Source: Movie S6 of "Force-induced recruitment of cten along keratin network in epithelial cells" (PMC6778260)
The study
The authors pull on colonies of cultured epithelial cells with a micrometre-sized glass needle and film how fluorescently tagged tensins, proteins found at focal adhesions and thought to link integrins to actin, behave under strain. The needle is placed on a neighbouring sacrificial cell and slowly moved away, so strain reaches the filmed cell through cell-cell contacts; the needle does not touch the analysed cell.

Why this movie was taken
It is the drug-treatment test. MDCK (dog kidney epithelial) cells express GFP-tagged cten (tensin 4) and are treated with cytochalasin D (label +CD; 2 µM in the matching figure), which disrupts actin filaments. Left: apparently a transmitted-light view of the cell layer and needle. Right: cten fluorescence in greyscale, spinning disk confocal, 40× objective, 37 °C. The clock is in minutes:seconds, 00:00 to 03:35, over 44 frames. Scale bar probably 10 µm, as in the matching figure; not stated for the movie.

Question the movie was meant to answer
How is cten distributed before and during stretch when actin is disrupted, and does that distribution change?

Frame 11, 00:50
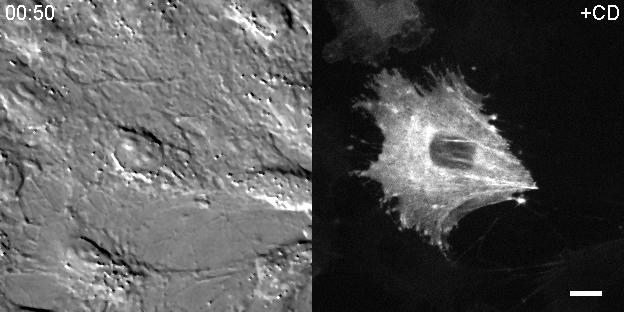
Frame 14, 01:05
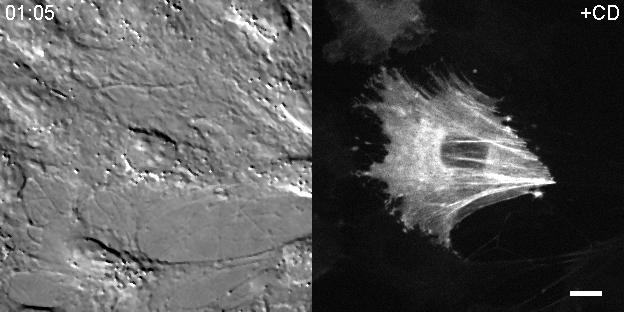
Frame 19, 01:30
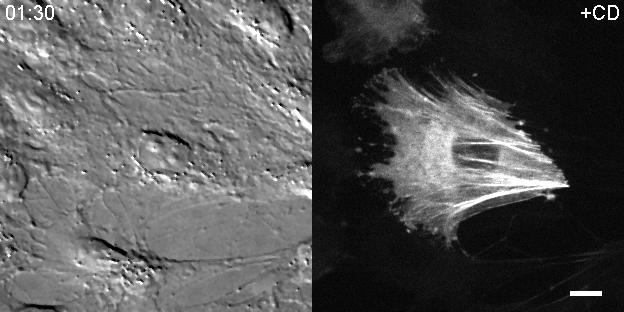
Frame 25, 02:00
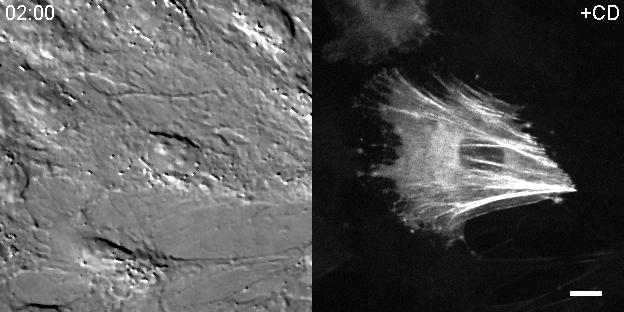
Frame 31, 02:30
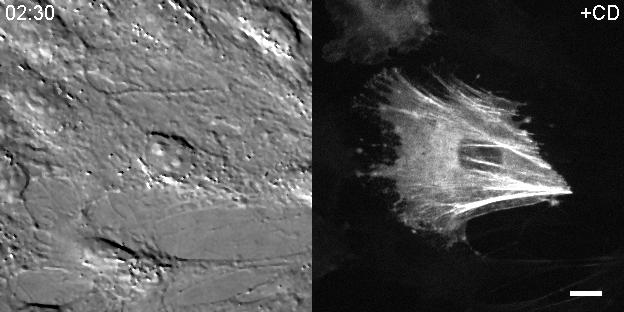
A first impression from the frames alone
Cten strands are history-dependent: similar corner position, much more cten after the pull. Seen: the corner lies near the same place at 00:50 and 03:35 and the cell is no longer at that end, but the arc to the lower lobe is far more distinct at 03:35. Inference: cten amount does not follow instantaneous stretch. Slow unbinding, lasting filament bundling or residual tension in the arc could each give this hysteresis. The arc remains smooth, so residual tension is a serious alternative.

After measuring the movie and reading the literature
Some stretched fibres keep cten after release
In one drug-treated kidney cell, two of four fibres carried more of the protein cten after springing back than at the same cell position during the pull, a lag that the paper already reports and measures in its release experiments.

The deciding test, cten per filament against the strand's own strain, cannot be run: the movie has no filament label and only one, incomplete release. What follows concerns one cell.

A pulled cell gathers cten onto strands running towards the pulled corner. Does the amount follow the stretch of the moment, or also the recent past? The corner sits at the same pixel column at 00:50, on the way out, and at 03:35, after recoil; the cell is then slightly shorter.

Two of four strands are brighter after recoil at this matched position. The lower arc carries about 1.4 times more cten, or 1.8 times if matched by cell length, and about 1.5 times when traced over a similar chord. The lower strand over the nucleus carries about twice as much, without clipping. Two strands speak against a general statement. The fan at the corner is dimmer, 0.79 times, and the upper nuclear strand is near unchanged, 1.06 to 1.17 times at the end but 0.8 times shortly before. The upper flank is only slightly higher and contaminated by clumps and edge. The first reader's claim fits the arc, not all strands.

Cten on the arc is also not a fixed function of corner position: while the corner hardly moves from 02:45 to 03:15, its signal drops by a fifth. Slow loss of bound cten is the likeliest reason, but this is inference. The arc stays smooth and the corner remains pulled out, so residual tension may contribute, and lasting gathering of filaments cannot be excluded. The bent upper nuclear strand stays visible, but shows too little excess to decide.

Retention recurs in two of five other movies opened. In S10 one strand keeps its signal after recoil and reaches half at about 05:05, against 40 seconds on loading. In S9, cten persists on torn keratin. S1, S7 and S8 show no clear release in the frames viewed.

None of this is new in kind. The source paper's Fig. 2 is titled history-dependent cten stability and shows, with n=28, that disassembly slows with stretch duration and not with maximum stretch. The rough, clipped decay here, 0.26-0.41 per minute, lies within its plotted range. Work on keratin plasticity and irreversible bundling is compatible.

What is left is that some retention appears with cytochalasin D present, where the paper reports only recruitment (Fig. 1G): two of four strands, one cell. Repeated releases under the drug, unclipped and with a keratin co-label, would test it.

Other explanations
1. Residual tension in the arc. FOR: arc smooth (length/chord 1.01), corner still pulled out (538 px against 472 before the pull), release incomplete; only some strands keep excess cten, as unequal tension would give. AGAINST: arc signal decays with the corner almost still; S9 and S10 retain cten after rupture or recoil. Tension could relax during that plateau. Contribution about 50%; as the main cause 20%.
2. Lasting bundling of filaments. FOR: thin strands converge into one arc by eye; keratin bundling is irreversible after unstretching in PMC13558057. AGAINST: clear loss within a minute. Not separable without a keratin label. Contribution about 40%; as the main cause 10%.
3. Shortening concentrates bound cten. Traced arc length falls 121 to 88 px from frame 25 to 44, but the frame 11 comparison is at similar chord, and summed arc signal falls 83,600 to 40,600. Minor.
4. Focus, gain or display change. The nuclear region looks blurrier after recoil; focus change could alter single strands, including the two nuclear ones. As the main cause of the arc excess, under 5%.
5. Corner position is not local strand strain. Partly valid and untested: the lobe retracts and the nucleus shifts, and strands behave differently. Matching by cell length enlarges the arc effect, but is not local strain either.

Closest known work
PMC6778260 (source; full text and both figures opened): nearest. Same history-dependent retention, n=28. Differs: Fig. 2 mentions no cytochalasin D and plots against time, not matched position. Left as new: only retention on 2 of 4 strands in one drug-treated cell.
PMC13558057 (opened, passages): keratin bundling in stretched epithelia is irreversible on its time scale after unstretching; slower, multicellular, no cten in the passages returned.
PMC10273143 (opened, passages): K8/K18 filaments lengthen plastically and 'remember' loading; in vitro, no cten.
PMC9563781 (opened, passages): epiplakin moves reversibly onto keratin through calcium under chemical or UV stress; not stretch.
PMC3749209 (abstract only): paxillin and zyxin at actin strain sites.

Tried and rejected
Normalising to a fixed rear window: the cell leaves it (169 to about 100) and the ratio inflates. Upper-flank box ridge index: includes edges and clumps. Arc traces at frames 11-12: approximate. S10 body-tip matching: the tip measure returned its limit value in most frames and is unusable; strand tip from a check used instead. S10 neighbour-cell strand: window flat at about 200-226 throughout, uninformative. S8 (keratin 8 partial knockout): no release in the frames viewed. First script failed on a missing module.

